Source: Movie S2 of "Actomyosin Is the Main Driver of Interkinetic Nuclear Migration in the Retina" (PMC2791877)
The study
Progenitor cells of the retinal neuroepithelium are elongated, running from an apical surface to a basal lamina, and their nuclei change position along this axis during the cell cycle. The authors image living zebrafish embryos to describe these nuclear movements and to test what the cytoskeleton and its motor proteins contribute to them.

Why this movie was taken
It is part of the basic description of the microtubule cytoskeleton in untreated cells. A control embryo at 28 hours postfertilization expresses EMTB-GFP, a GFP-tagged microtubule-binding protein (E-MAP-115, ensconsin) that labels filamentous tubulin; brighter grey means more label. There is one greyscale panel, and nuclei are not shown in a separate colour. The frames are confocal projections about 40 s apart, 23 frames in all, with a red clock (h:min:s) running from 0 to 14 min 47 s. There is no scale bar, and the apical and basal sides are not labelled in the frames.

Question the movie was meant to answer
How are microtubules arranged in the cells of the retinal neuroepithelium, and does their distribution change over minutes?

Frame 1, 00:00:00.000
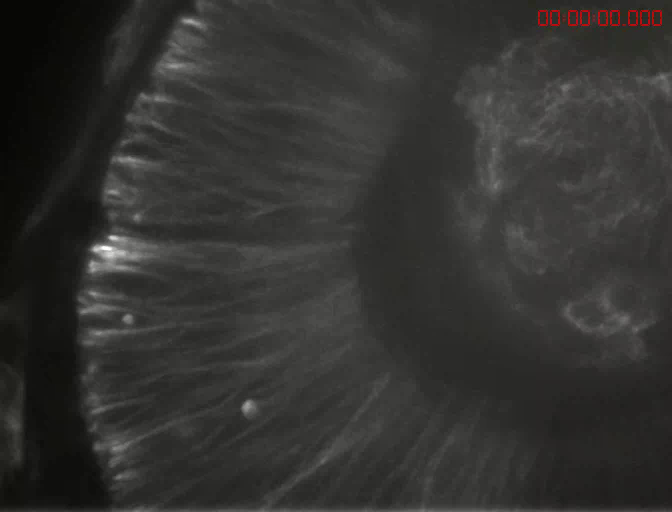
The retinal neuroepithelium is a single layer of elongated progenitors, each spanning from the apical surface, facing the pigment epithelium, to the basal lamina, facing the lens. The sides are unlabelled, but the convex outer margin should be apical, because the rounded mass on the concave side, with its irregular meshwork of label, is probably the lens. Nuclei shift along these cells through the cycle and, in vertebrate neuroepithelia generally, divide at the apical surface. Microtubules could serve as tracks for motors pulling nuclei, or as scaffolding, so their layout and stability matter.

At the start, the progenitors hold their microtubules in bundles parallel to the apicobasal axis, seen as EMTB-GFP fibres fanning toward the lens. Label is strongest in short tufts at the apical endfeet, falls to a minimum around mid-depth, where dark spindle-shaped gaps between thin fibres probably mark nuclei, and rises again basally as a diffuse band with fainter individual fibres. The apical tufts fit centrosomes lying apically, as in the study's centrin2-GFP control (Movie S4), though narrow endfeet may also pack microtubules more densely. I see no clear mitotic spindle, but EMTB leaves microtubules as HeLa cells enter mitosis (PMC5778756), so one could be faint. Two compact round bodies could be dying-cell fragments or label aggregates. One frame cannot show whether the bundles are stable; the next minutes will test that.

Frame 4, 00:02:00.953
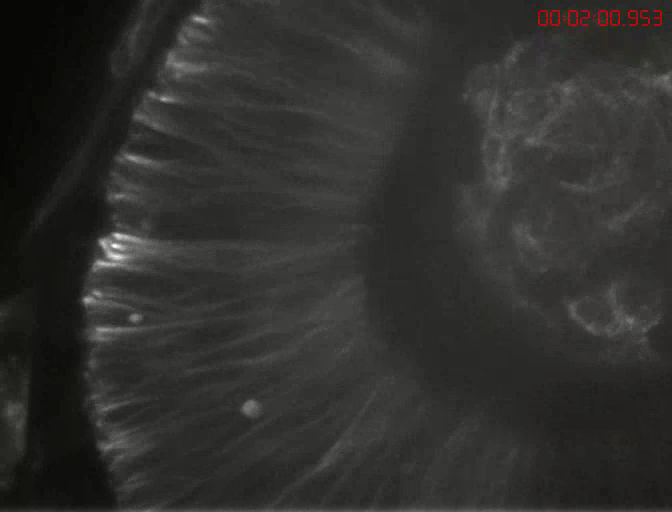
The progenitors keep their microtubules in the same apicobasal arrangement over these two minutes: long bundles still run toward the lens, and EMTB-GFP tufts remain strongest at the apical endfeet. No tuft leaves the apical margin and no wave of label passes basally. Two minutes is too short to say that the layout outlasts single microtubules. In the study's EB3-GFP control of the same age (Movie S3), growing ends leave the apical side and move basally within tens of seconds, so a steady layout can hide continuous growth.

Detail within the endfeet does change. The brightest cluster now resolves into several fibres converging on the margin, and the neighbouring tuft narrows into small bright points. On the cluster's other side, faint subapical label, including two small specks, dims relative to the tissue and leaves a dark wedge. Microtubules may be splaying or disassembling there, but the lens and retina shift together with these changes, so a small focus change could produce them. EMTB also leaves microtubules as HeLa cells enter mitosis (PMC5778756), but no rounded cell or spindle appears in the wedge. The two round bodies stay compact and show no fibres joining them, so they still look like debris or aggregates.

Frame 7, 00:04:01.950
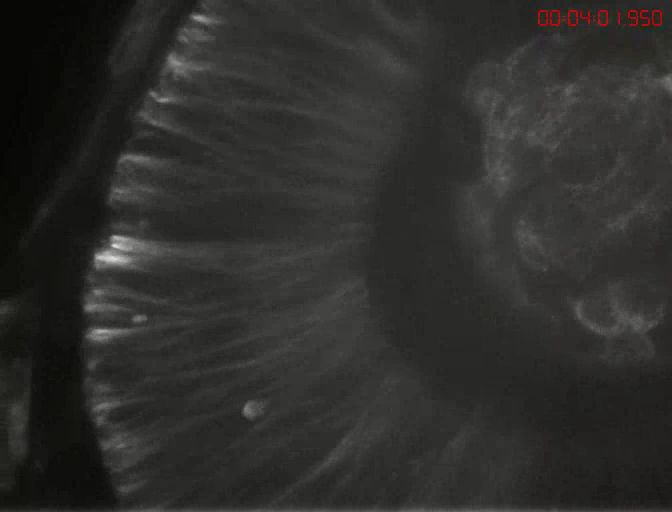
The progenitors keep their standing apicobasal microtubule array through four minutes, about the time in which single microtubules often turn over in other cells. The same long bundles still reach toward the lens, with EMTB-GFP concentrated at the apical endfeet and no label passing basally, so what persists is probably the arrangement rather than each filament.

The endfeet themselves keep changing. The brightest cluster first draws into a compact tuft, then extends along the margin and ends as two separate tufts, the second where only a thin fibre had been. Local microtubule growth or shifting between neighbouring endfeet could do this. However, the lens cell outlines change over much the same interval, so a small focal shift probably contributes.

The smaller round body lengthens to about twice as long as wide, looks double, and creeps basally past the neighbouring fibres by about half its starting width, while the larger gains a dim lobe. Neither gains fibres or poles, which fits cell fragments squeezed between progenitors better than spindles. The dark gaps show no clear nuclear movement.

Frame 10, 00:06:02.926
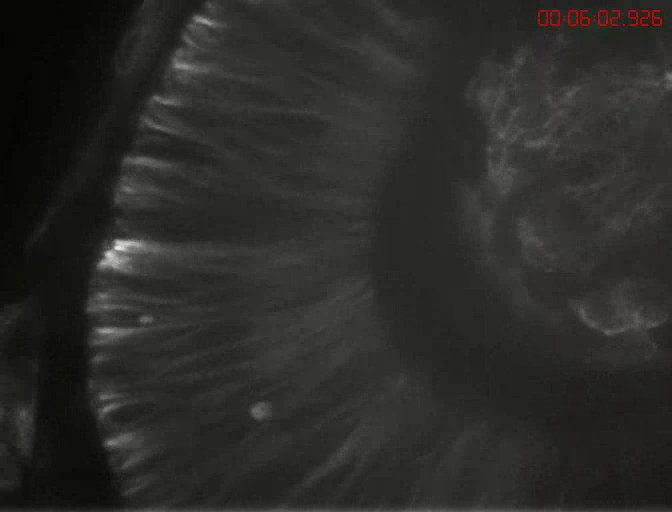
The progenitors still hold their microtubules in a standing apicobasal array at six minutes, with EMTB-GFP concentrated in the apical endfeet and long bundles running toward the lens. Change is easiest to see in the bright endfeet, although finer fibres deeper in the epithelium also shift. In the brightest cluster, the two tufts seen at four minutes split into several short fibres, then regroup into one ragged mass. That reversal argues against lasting growth into a neighbouring endfoot. Fibres probably flex, splay or turn over within endfeet that stay put, though the lens outlines are still changing, so a focal shift may contribute.

Farther along the apical margin, fibres bow around a dark oval just beneath the surface, which has been in the same place since the start and now looks clearer. It could be a nucleus lying apically, with microtubules pressed around it; because it stays put, this is not migration. No spindle appears there. The smaller round body stays elongated, about twice as long as wide, so its lengthening was not a brief artefact, but it has not split.

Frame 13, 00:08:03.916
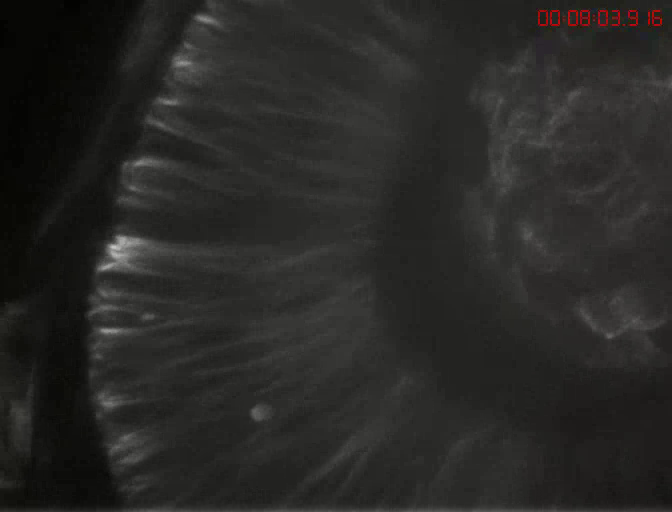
The progenitors keep their apicobasal microtubule array past eight minutes. EMTB-GFP stays concentrated at the apical endfeet, and the long bundles still converge toward the lens, with no wave of label passing along them. Fine structure within the endfeet keeps changing: the brightest ragged mass opens into several fibres, one angled along its edge, while a single tuft farther along the margin frays into thinner strands. Microtubules are probably splaying or turning over within anchored endfeet, though lens outlines still shift, so refocusing may contribute.

The apical dark oval noted at six minutes stays in place and almost as dark; only the fibre along one side dims, which blurs its outline. A gap that outlasts changes in the fibres around it fits a resting nucleus, although none is labelled. Elsewhere along the margin, fibres now curve around another dark oval, possibly a nucleus, but no spindle or clear nuclear movement appears.

The larger round body briefly lengthens, then is round again within about 40 s. That suggests a small body jostled during the scan, or brief deformation, rather than lasting fragmentation.

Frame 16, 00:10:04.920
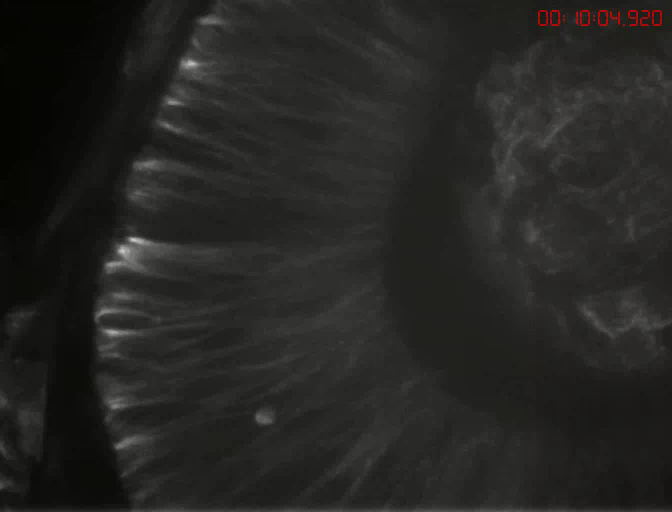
The progenitors keep their polarised microtubule array through ten minutes, with EMTB-GFP still strongest in the apical endfeet and long bundles reaching toward the lens. The clearest change is just beneath the apical surface, where fibres flanking a dark gap progressively sharpen into a nearly closed, spindle-shaped outline, tapering basally into a thin fibre. This is probably a microtubule cage around an apical nucleus, continuing into the cell's basal process, although bundles in adjacent cells could also frame the gap. The gap stays elongated and contains no mitotic spindle, so I see neither mitotic rounding nor nuclear migration.

The smaller round body, at the basal tip of this gap, fades in place over the two minutes while the larger one persists. It may be leaving the focal plane or dispersing. The brightest endfoot mass also separates into distinct tufts that remain apical, consistent with local rearrangement, though the slight tissue shift could contribute.

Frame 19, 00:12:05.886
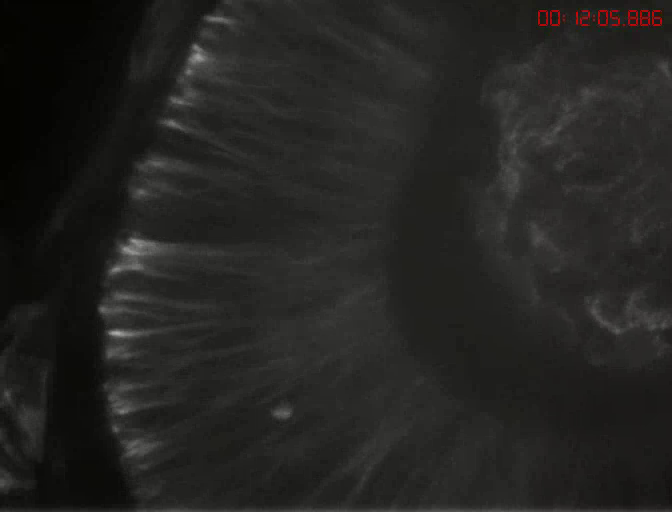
The progenitors keep their apicobasal microtubule array through twelve minutes, with EMTB-GFP still strongest in anchored endfeet, but the apical "cage" does not last. Its curved edge dims within about 40 s, and by the next minute separate, straighter fibres cross the area, while the bright bundle flanking it stays put. The closed outline I read as a cage around a nucleus is therefore less secure; fibres at different depths could have framed the gap as the eye shifted slightly. A nucleus leaving the plane would look similar, but no gap can be followed travelling basally, and no spindle replaces it. The brightest endfoot cluster again compacts, then splays, as before.

The larger round body moves steadily toward the lens, beyond the tissue drift, by about one body width, or roughly 5% of the epithelial depth, without a lasting change of shape. It made a smaller basal excursion and returned between about four and nine minutes. It is probably a cell fragment pushed or carried between progenitors, although tilting of the tissue could contribute. Its movement is not evidence of nuclear migration.

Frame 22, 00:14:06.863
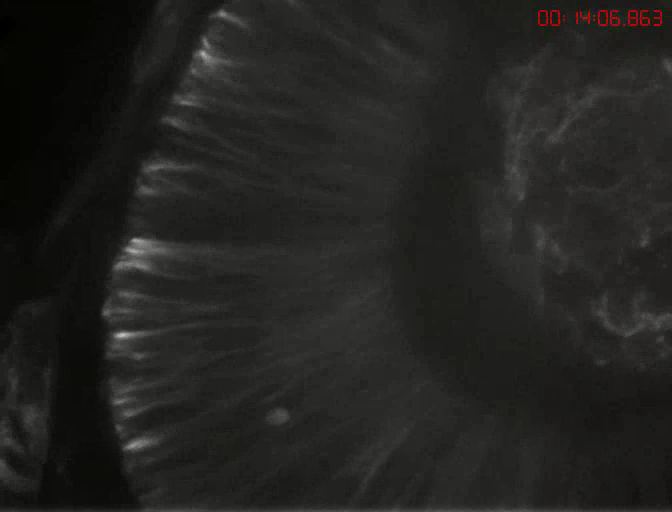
The progenitors keep their polarised microtubule array past fourteen minutes: EMTB-GFP tufts stay strongest in the apical endfeet, and long bundles still fan toward the lens. No label moves basally as a wave. That does not show what nuclei need, because they are unlabelled and probably move asynchronously, and filaments could be turning over within the bundles.

The clearest changes are in the endfeet. A tuft that had just frayed gathers back into a compact bundle within about 40 s and remains so, while the brightest cluster separates into distinct fibres, with an arched fibre beside it that sharpens and then broadens. Local bundling or splaying is likely, although changing lens outlines still allow a focal contribution. Finer fibres deeper in the epithelium also change, at lower contrast. No spindle or traceable nuclear movement appears.

The larger round body becomes rounder and about half as bright above its surroundings, and shifts back toward the apical side by about a third of a body width, against the small tissue drift. Its earlier basal movement was therefore not sustained transport; jostling or tilting explains it better.

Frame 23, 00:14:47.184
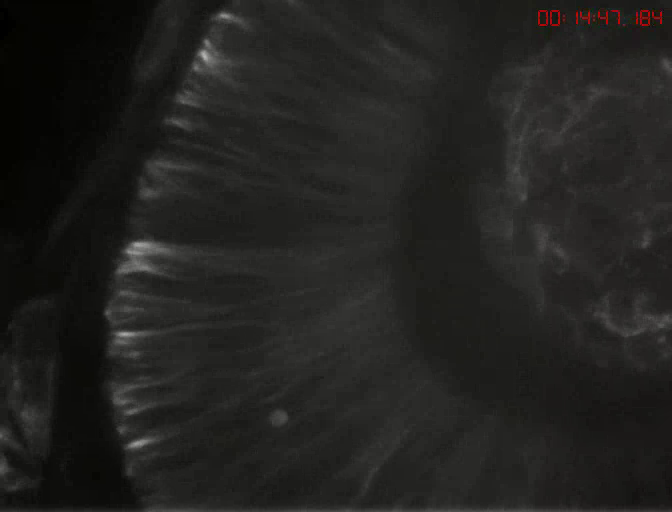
The progenitors end the movie with the array they began with: apicobasal microtubule bundles, with EMTB-GFP tufts brightest at the apical endfeet, least label around mid-depth, and a diffuse rise toward the basal side. In these last 40 s the clearest changes are again endfoot detail. The two brightest tufts draw closer, hazy label fills the space between them and the arched fibre, and a faint strand shows beside a bright, compact bundle that otherwise holds. These changes are no larger than earlier reversible ones, so local flexing, turnover or slight refocusing could explain them. The round body is a little rounder, no dimmer, and still without fibres.

The arrangement is therefore stable over nearly 15 minutes at the scale of the tissue, as a track or scaffold would need to be, but neither role is shown. EMTB-GFP reveals neither filament polarity nor turnover, and EMTB can itself stabilise microtubules (PMC5778756; PMC5653239). The EB3-GFP control (Movie S3) adds that growth runs mostly from apical to basal, so a steady layout probably contains growing filaments. Rearrangements within single cells could have been missed.

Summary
Retinal progenitors hold a microtubule array aligned with their apicobasal axis. EMTB-GFP fibres run from the convex margin, read here as apical, toward the lens. Label is strongest in the apical endfeet, lowest around mid-depth, where gaps probably mark nuclei, and rises again basally as a diffuse band. Apical centrosomes, marked by centrin2-GFP in the study's control (Movie S4), could organise this layout. Narrow endfeet could also concentrate label.

The layout persists from 0 to 14 min 47 s while the eye drifts by about a tenth of the epithelial depth. Change is easiest to see in the endfeet: the brightest cluster repeatedly splits and regroups (about 4, 6, 8 and 12 min), and another tuft frays at 12 min and is compact again within 40 s. Finer fibres deeper in the epithelium also change. One dark subapical gap stays in place throughout; fibres almost close around another at 10 min, but that outline is gone by 12 min. Flexing, turnover or focal shift could explain these changes. I saw no clear spindle and no traceable nuclear movement, but EMTB leaves microtubules at mitotic entry in HeLa cells (PMC5778756), so a faint spindle could be missed. Retina and lens both dim by about a third, so bleaching is likelier than disassembly.

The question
The movie answers this partly. It shows the arrangement clearly: from 0 min, microtubules form long apicobasal bundles with the brightest tufts apically. At the scale of the tissue, their distribution is stable, since the frames at 0, 4, 8, 12 and 14 min 47 s show the same polarised pattern, with only local rearrangement.

It does not settle stability within single cells. Cell borders and nuclei are unlabelled, focus shifts slightly, and EMTB-GFP reports neither filament turnover nor polarity and can stabilise microtubules. The EB3-GFP control (Movie S3) shows growth mostly from apical to basal over seconds to minutes, so the steady layout is probably dynamic within. Whether the array carries nuclei, or rearranges as they move, is not tested.

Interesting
1. Endfoot tufts splay and regroup within minutes, yet fine fibre patterns deeper in the epithelium are not better preserved: over about 8 min the apical pattern stays the most similar to itself. Endfeet may therefore look dynamic mainly because they are bright. Confidence is low on relative turnover, because basal contrast is poor and refocusing contributes. Photobleaching or photoactivating tubulin apically and basally, with a membrane marker, would test it.

2. Fibres curve around dark subapical ovals. Microtubules may form a cage around nuclei, which could transmit force to them; in chick neuroepithelium, EMTB-GFP shows apicobasal microtubules reaching toward and around the nucleus (PMC5653239). Confidence is low to moderate here: one gap persists throughout, but the clearest closed outline was lost by 12 min and adjacent cells could have framed it. Sparse EMTB-GFP labelling with a nuclear marker would test it.

3. Two compact round bodies sit among the progenitors. The smaller lengthens, creeps basally by about one body width in the first 6 min or so, and fades from 8 min. The larger moves basally and partly back, twice. They may be apoptotic fragments jostled by neighbours. Confidence is moderate that they are not spindles, but low on identity; label aggregates remain possible. Annexin V, a membrane marker and tracking in z would help.

